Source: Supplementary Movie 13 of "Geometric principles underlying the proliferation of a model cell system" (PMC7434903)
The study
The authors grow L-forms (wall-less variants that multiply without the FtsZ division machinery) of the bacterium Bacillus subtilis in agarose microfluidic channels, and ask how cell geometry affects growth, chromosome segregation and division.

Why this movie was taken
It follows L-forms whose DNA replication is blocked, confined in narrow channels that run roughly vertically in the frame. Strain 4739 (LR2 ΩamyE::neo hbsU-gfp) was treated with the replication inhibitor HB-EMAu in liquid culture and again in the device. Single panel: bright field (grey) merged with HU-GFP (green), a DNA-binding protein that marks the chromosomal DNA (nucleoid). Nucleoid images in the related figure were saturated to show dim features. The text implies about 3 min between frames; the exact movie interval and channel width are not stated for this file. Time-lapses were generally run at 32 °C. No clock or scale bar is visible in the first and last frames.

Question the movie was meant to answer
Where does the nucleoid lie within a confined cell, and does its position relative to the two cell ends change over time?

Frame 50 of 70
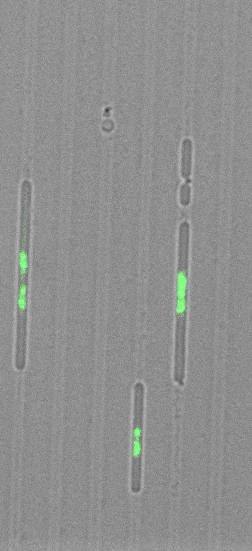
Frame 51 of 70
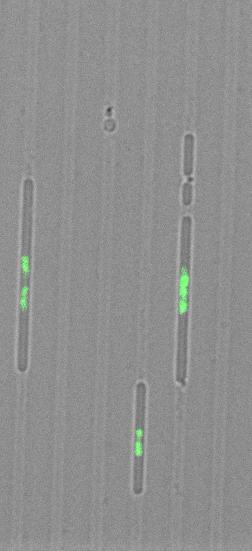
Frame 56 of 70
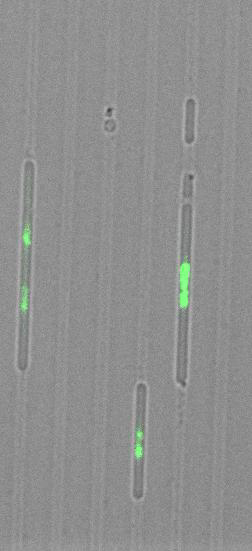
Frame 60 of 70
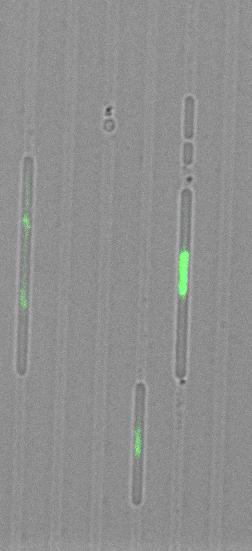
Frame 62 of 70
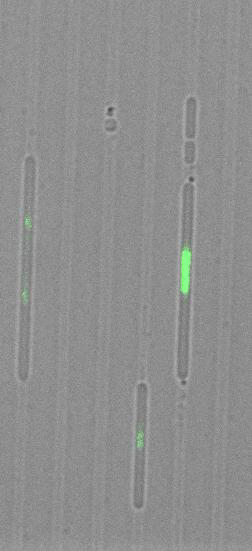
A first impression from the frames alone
Two DNA lobes separate late and fast, then stop at roughly equal spacing from each other and from the ends. After many reversible splits and mergers, the lobe spacing roughly doubles between about frames 52 and 58 while the cell lengthens by only about a tenth. Nearly all of the movement is by the upper lobe. Separation then halts for several frames. At frames 58-60 the distances end-to-lobe, lobe-to-lobe and lobe-to-end are roughly 63, 76 and 74 display units, so the lobes sit near 0.30 and 0.65 of the length. Two independently centred chromosomes would be expected near one quarter and three quarters. Near-equal gaps would instead suit three cytoplasmic spaces in balance, or a tether limiting separation. The late onset could mean delayed decatenation of copied DNA or weakening of the drug; both are inference. The lobes dim during this period, so their centres are uncertain.

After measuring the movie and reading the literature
DNA lobes part quickly in one fading cell
In one of three wall-less bacteria with DNA copying blocked, two clumps of DNA moved apart faster than the cell lengthened and stopped at roughly even spacing, but the cell was already fading and the spacing became uneven afterwards, so a rule of even spacing is not shown.

What cannot be tested comes first. These files hold no origin, terminus, ribosome, topoisomerase or viability marker, so the mechanism stays open.

What is seen, in 1 of 3 nucleoid-bearing cells. In the left cell the two HU-GFP lobes go from 37 to 71 px apart between frames 52 and 58, while the cell goes from 197 to 214 px. The lower lobe hardly moves; the upper covers 34 px while its pole covers 14. The change is far above the 4.3 px frame-to-frame noise. At frame 60 the gaps are 62, 76 and 78 px, with lobes at 0.29 and 0.64. The first reader's numbers hold.

Is it a late release? Partly. A smaller burst at frames 33-37 was undone by frame 44, but the late one is about twice as large and did not reverse. Delayed decatenation is therefore weakened, not excluded.

Is the stop a resting position? Doubtful. Bright-field contrast was falling before the lobes slowed at frames 57-58; the upper pole stopped at frame 59; HU-GFP fell from frame 60. As the lower pole later moved outward the gaps became about 65, 72 and 95 px, though dim lobes make late centres uncertain. Against a failing cell: label loss follows the slowing, the cell still lengthens at about 2.2 px per frame, and the middle cell also fades while it lengthens. I give decline of the cell about 50%.

Are the lobes joined? Green between them exceeds both outer sides in 8 of 8 frames, but only marginally at the lower lobe in two frames, and no thread is resolved. Compression could contribute.

Elsewhere: 0 of 3 movies opened show the burst and stop. The one measurable drug-treated cell, in Movie 12, ends with lobes at 0.39 and 0.69, reached by merging and division. Movie 11 lacks poles; Movie 4 was only looked at. The middle cell's lobes stay 11-19 px apart and the right cell's reach about 31 px slowly.

In print: Fig. 6 and Supplementary Fig. 5a follow only the right cell; Fig. 5 concerns division. The text reports nucleoid movement faster than elongation. The right nucleoid moved about 6.7 px per frame after division, near the upper lobe's 5.75, so one partitioning process could serve both; that is inference. Splitting, fusion and pushing apart are reported in E. coli filaments.

Conclusion: the movement is real and of a known kind. One event in one fading cell cannot support an even-spacing rule.

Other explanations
Three cytoplasmic spaces in balance (about 20% for the stop). For: gaps 62/76/78 by centres, 56/58/65 by edges at f60. Against: not kept as the lower pole moves out, about 65/72/95 at f65, though lobes are dim and the cell may no longer be normal; Movie 12 gives 83/62/66.
DNA tether limits separation (about 20% for the stop). For: excess green between lobes in 8 of 8 frames. Against: the lower-side excess is marginal, the signal is as wide as a lobe so no thread is resolved, and free HU-GFP or codec bleed could contribute.
Late decatenation or drug weakening giving two chromosomes (about 20% for the move). For: the late burst is about twice the earlier one (40.0 versus 17.8 px in 6 frames) and never reverses. Against: signal between lobes persists; lobes not at 1/4 and 3/4. Not excluded.
Decline itself loosening the nucleoid and causing the move (about 20%). For: contrast drifts down from about f47. Against: the middle cell dims without separation. 
Tracking artefact (under 5% for f52-58).

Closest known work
Nearest opened: PMC12187137, E. coli: filamenting cells show transient nucleoid fusion, splitting and changes of direction depending on polysome position, and polysomes between nucleoids push them apart. Same: reversible splitting and pushing apart. Differs: walled, replicating cells.
PMC7434903 (source, opened): nucleoid re-centring faster than elongation; differs in being a single nucleoid after a division.
PMC11205073 (opened): its reference list has van Helvoort 1998, 'Fused nucleoids resegregate faster than cell elongation' in E. coli filaments after chloramphenicol release (title only seen).
PMC6522522 (opened): blobs of one E. coli chromosome split and merge within minutes.
PMC7300352 (abstract only): backward moves of B. subtilis origins. Wu et al. 2019 was not found by search.
Left as new: one example in a replication-blocked L-form, with no rule established.

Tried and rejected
My first draft said the stop was growth arrest in a dying cell and rated it 75%; the check went against this, since slowing precedes the label loss and the cell keeps lengthening, and the middle cell fades while lengthening. Lowered to 50%. My first draft also said the right cell kept one mass; it often resolves into two peaks 17-31 px apart, corrected. Drift: at most about 2.5 px in y. Field-wide bleaching: rejected, the right cell's signal rises. Integrated bright-field darkness as a test of cell content: left falls from about 105-117 (f52-55) to 82-88 (f57-60) and about 70 (f64-65), middle and right too noisy to compare. Chromosome count by summed green: abandoned, saturated, with a 37% step between f50 and f51. Width of the inter-lobe signal: inconclusive. The earlier bridge check at f36-43 also gives more green between lobes than outside, but lobes are so close that blur could explain it. Pole finding failed in the left cell at f63 and from f66, in much of the right cell, and in some Movie 12 frames; those were not used.

